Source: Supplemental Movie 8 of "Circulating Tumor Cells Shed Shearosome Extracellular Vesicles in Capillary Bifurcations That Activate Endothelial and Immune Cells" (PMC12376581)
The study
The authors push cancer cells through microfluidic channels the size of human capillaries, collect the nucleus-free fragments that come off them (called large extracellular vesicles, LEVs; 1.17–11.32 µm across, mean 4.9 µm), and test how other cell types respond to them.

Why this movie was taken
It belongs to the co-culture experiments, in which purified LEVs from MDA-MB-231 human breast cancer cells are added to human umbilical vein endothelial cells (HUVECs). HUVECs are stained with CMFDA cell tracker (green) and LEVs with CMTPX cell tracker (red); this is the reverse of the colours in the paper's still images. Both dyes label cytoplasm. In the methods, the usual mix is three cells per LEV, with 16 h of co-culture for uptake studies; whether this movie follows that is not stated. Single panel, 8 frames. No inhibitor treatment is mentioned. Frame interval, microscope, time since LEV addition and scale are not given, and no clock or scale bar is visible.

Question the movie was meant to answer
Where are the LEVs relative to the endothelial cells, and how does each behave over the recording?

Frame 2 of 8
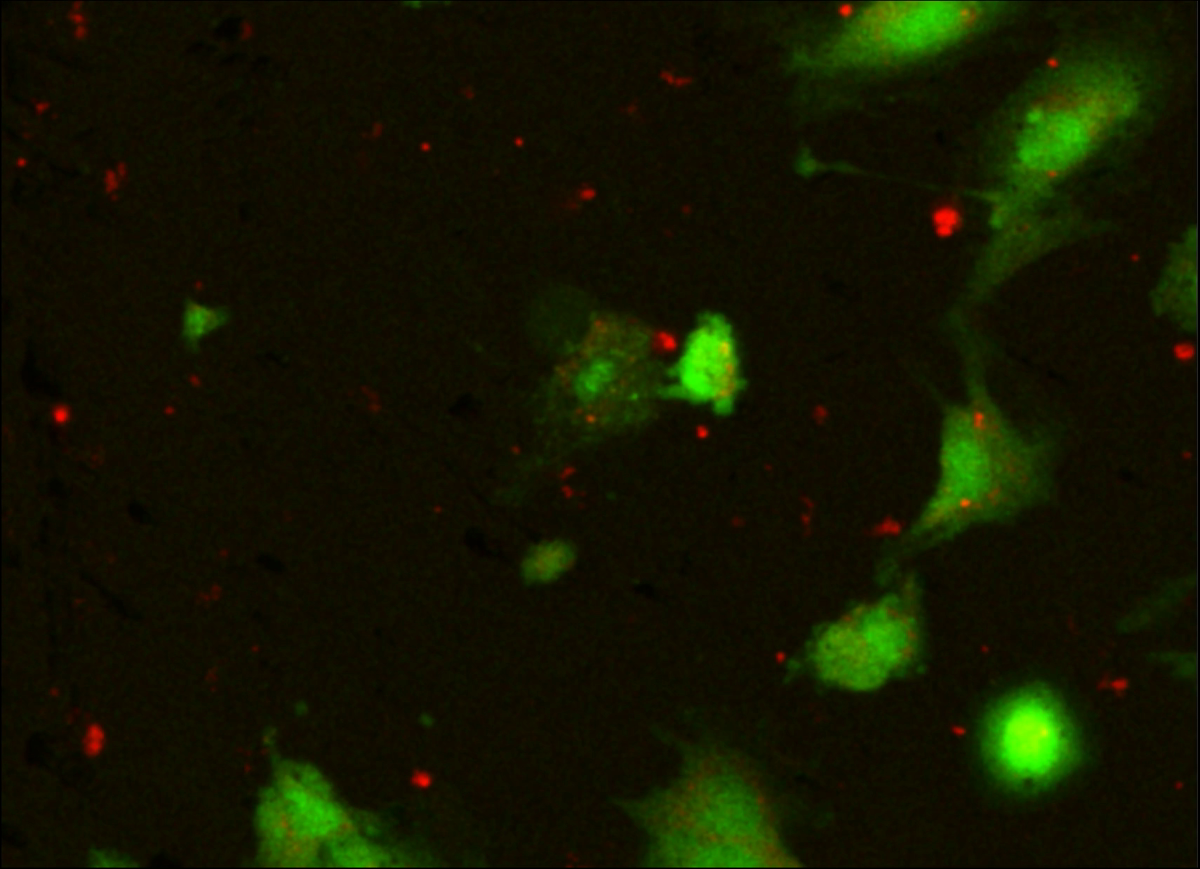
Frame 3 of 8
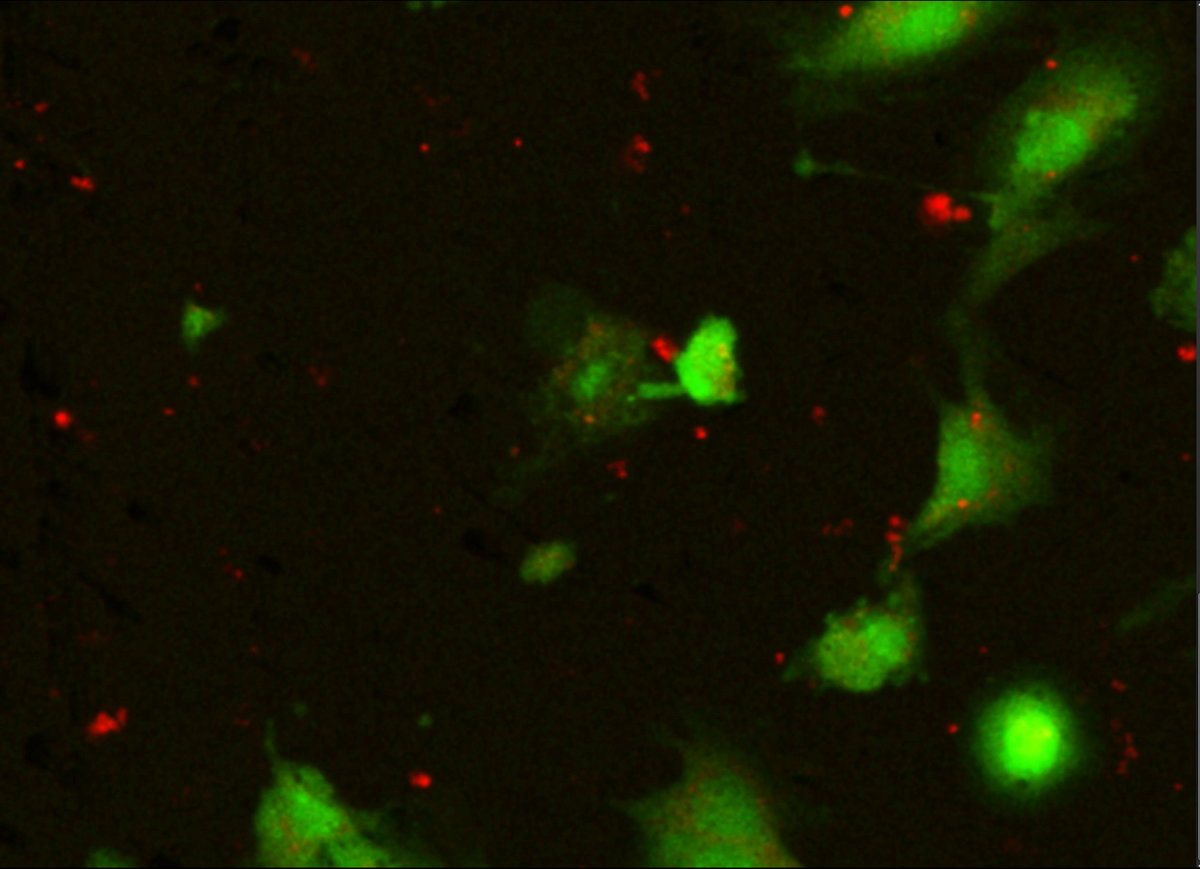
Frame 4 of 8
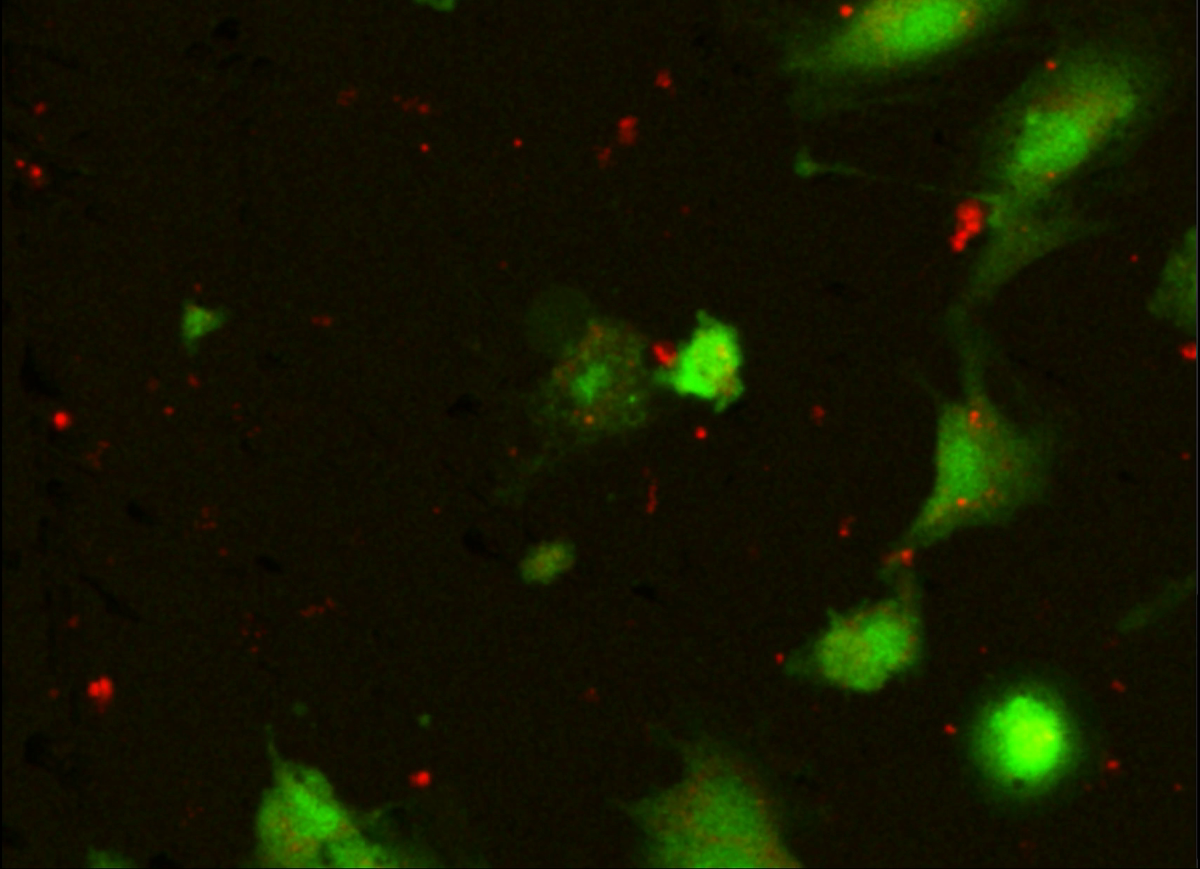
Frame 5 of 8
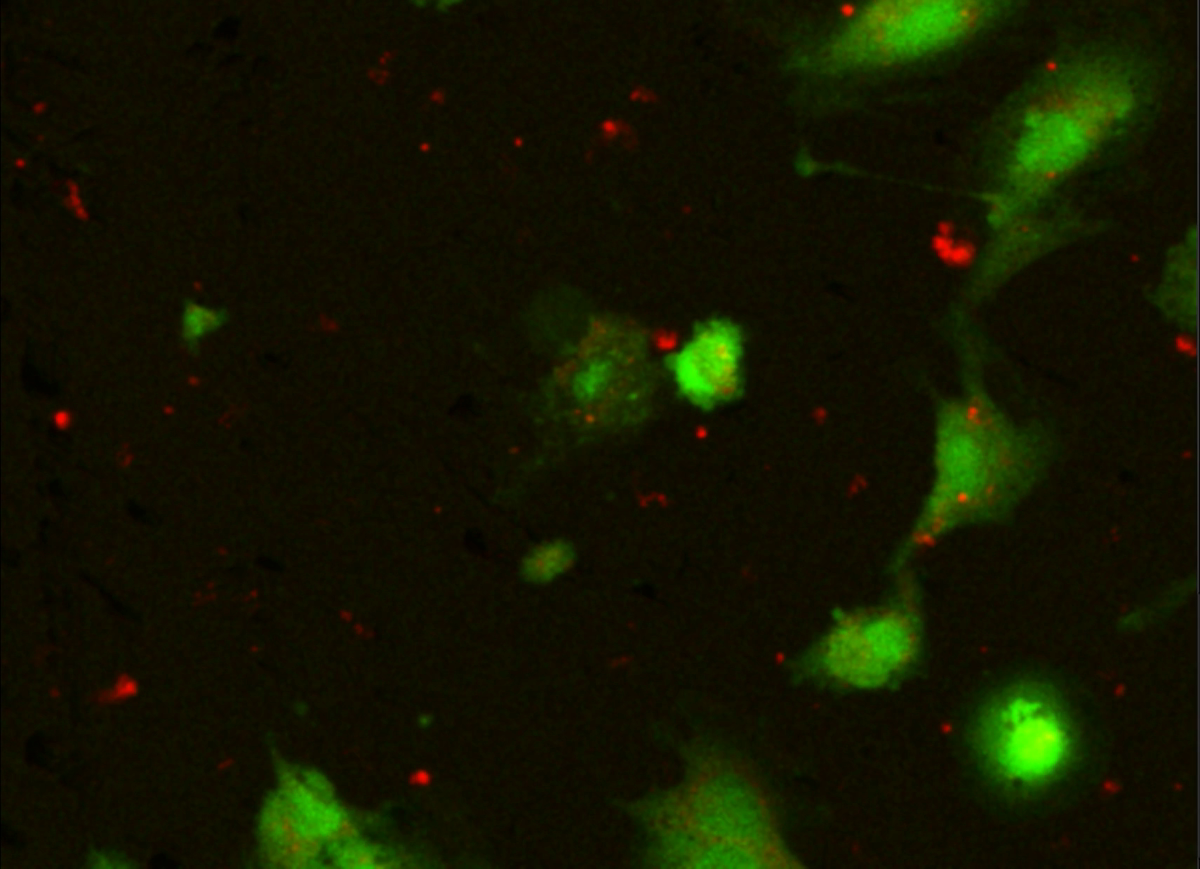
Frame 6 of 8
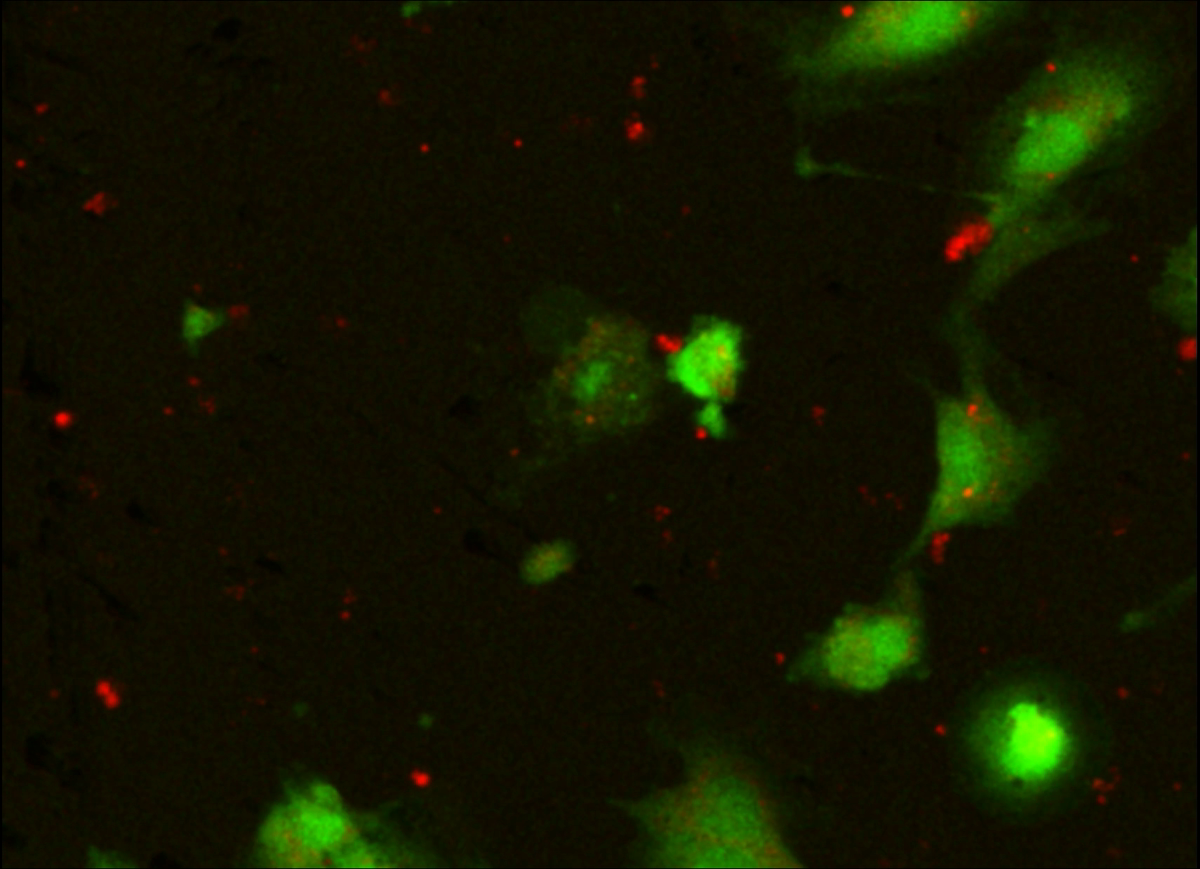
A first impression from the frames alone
LEVs split into fixed singles and clusters that wander and reshape within small territories. Seen: several compact CMTPX spots (beside the compact cell, at far left, at lower left of centre) keep their places throughout. Multi-lobed clusters change shape and orientation every frame, including far from any cell, yet recur in the same small areas. Inference: confined wandering suggests a one-point tether, such as a membrane strand, matrix fibre or one stuck member, with the rest in Brownian motion or convection. The clusters do not shift in one common direction, which argues against stage drift. A more speculative reading is that some fragments keep a working actomyosin cortex and deform themselves; nucleus-free cell fragments are known from other systems to crawl and change shape. Either reading affects which LEVs are available for uptake.

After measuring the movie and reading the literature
Loose vesicle clumps drift; single vesicles stay stuck
In one short movie, 9 of 10 single tumour-cell fragments tracked outside blood-vessel cells barely moved, while 5 of 7 tracked clumps drifted and changed shape in a way that fits passive random motion, with no measurable leash; the cause was not tested.

The decisive tests of cause, a known time base, fixed or inhibited fragments, and fragments without cells, do not exist for this movie. What follows is therefore seen motion plus an inferred cause, in one field.

The movie shows tumour-cell fragments (red) among endothelial cells (green). The first reader saw single fragments staying still while multi-lobed clusters wandered within small territories, and proposed a one-point leash or active contraction.

The contrast between still and moving objects is real. Frame 1 copies frame 8, leaving seven time points. Nine of ten tracked singles outside cells moved at most 2.2 pixels per frame; the tenth may be contaminated by a passing cluster. Five of seven tracked clusters moved 21-41 pixels per frame and rearranged their lobes. The other two, next to cells, moved only 7-8 pixels. Stationary detections were isolated in 89-92% of cases, mobile ones in 17-22%, although fast singles could have escaped linking.

The small territories are not confirmed. None of the five wandering clusters departs from an unconfined random walk, they ended 18-112 pixels from where they began, and their steps have no direction memory. Strong confinement would have been detected; weak confinement would not. One cluster wedged between two cells is nominally confined.

Could a cluster be one particle recorded several times in a slow exposure? Internal spread does not scale with step size across all five, which argues against this for the two brightest. For the three dimmer clusters the ratios are similar and compact views are brighter, so a contribution stays open.

The simplest reading, about 75% likely, is passive: singles stuck to the dish, loose floppy aggregates tumbling by Brownian motion. Two bright fixed singles match or exceed the dimmer moving clusters in brightness, so adhesion probably matters more than size. Neither adhesion nor passivity was tested.

The paper already says that some external LEVs move in a Brownian manner while those co-localized with cells do not, and takes this as support for uptake. None of its five data figures plots this motion; the supplementary images could not be displayed. What I did not find there is that singles on apparently bare areas are still too: eight of ten seeds lie on near-background green. Unseen thin cell sheets remain possible. Immobility here is thus weak evidence of uptake, although the confocal sections and flow cytometry do not depend on it.

Motile blebbing vesicles are known, but nothing here shows that. No other supplied movie shows co-culture. I score this as ordinary colloid behaviour with one caution.

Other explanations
1. One-point tether: no plateau in 0 of 5 free clusters, strong confinement rejected; a long or soft tether remains possible. F fits holding by neighbouring cells. About 10% for free clusters.
2. Active actomyosin deformation: no directional persistence and nothing that requires it, but untested without fixed or inhibited LEVs. Blebbing large vesicles exist elsewhere. About 5%.
3. Multi-exposure artefact, one wandering particle recorded several times per frame: explains why only movers look multi-lobed. For: peak falls as spread grows in C, D, E (r = -0.77, -0.58, -0.46). Against: internal spread does not scale with step, 6Rg2/MSD 0.26 (C) to 2.54 (A), and A, slow and bright, is largest. C, D and E have similar ratios (0.26-0.40), so it stays open for them. About 10% overall, low for A and B.
4. Stage drift: excluded by fixed spots.
5. Different clusters passing through the same places: unlikely for very bright A and B, possible at some steps for C-E.
6. Fixed singles lying on unseen thin endothelial sheets: 8 of 10 seeds sit at near-background green (ring 10.8-14.5; background 13.3 +/- 1.1), seven of them 67-245 px and one 52 px from visible cells; s6 and s7 are 14-16 px from cells. Dye-poor lamellae cannot be excluded.

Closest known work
Nearest: PMC12376581 (opened, targeted passages), same movie; states Brownian-like motion of some external LEVs. Left as new: counts, the fixed external singles, and the single/cluster split, in one movie.
PMC11042361 (opened, targeted passages): preprint, same sentence.
PMC11906356 (opened, targeted passages): blebbisomes, large nucleus-free vesicles (MDA-MB-231 among the sources), motile with contractility-dependent blebbing; about 10 um on average and released by retraction of cells, not shear; such behaviour is not shown here.
PMC12540046 (opened, targeted passages): commentary on blebbisomes.
PMC5491521 (opened, targeted passages): bacteria adhering to surfaces show nanoscopic confined Brownian motion through tethers; the free clusters here do not show a plateau.
PMC10339793 (not opened, abstract only): flexible colloidal molecules, a physical analogue of jointed clusters.
PMC13419584 (not opened, abstract only): motile anuclear neutrophil cytoplasts in lung capillaries.

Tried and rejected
Recurrence using frame 1: rejected, duplicate of frame 8. MSD plateau for A-E: not found; simulated single-track power 0.66 for complete confinement, 0.37 at r = 0.3, 0.06-0.21 at r = 0.5-0.9. Directional persistence: none. Common convection: no consistent direction across five clusters, small flow not excluded. Multi-exposure artefact: rejected as a general account, open for C-E. Capture of the cluster near the right-hand cell (frames 2-6) as a spot on its edge (frames 7-8): visible in a check but rests on one unlinked interval, not claimed. Literature searches gave no paper on mobility of single versus clustered large vesicles beside cells.

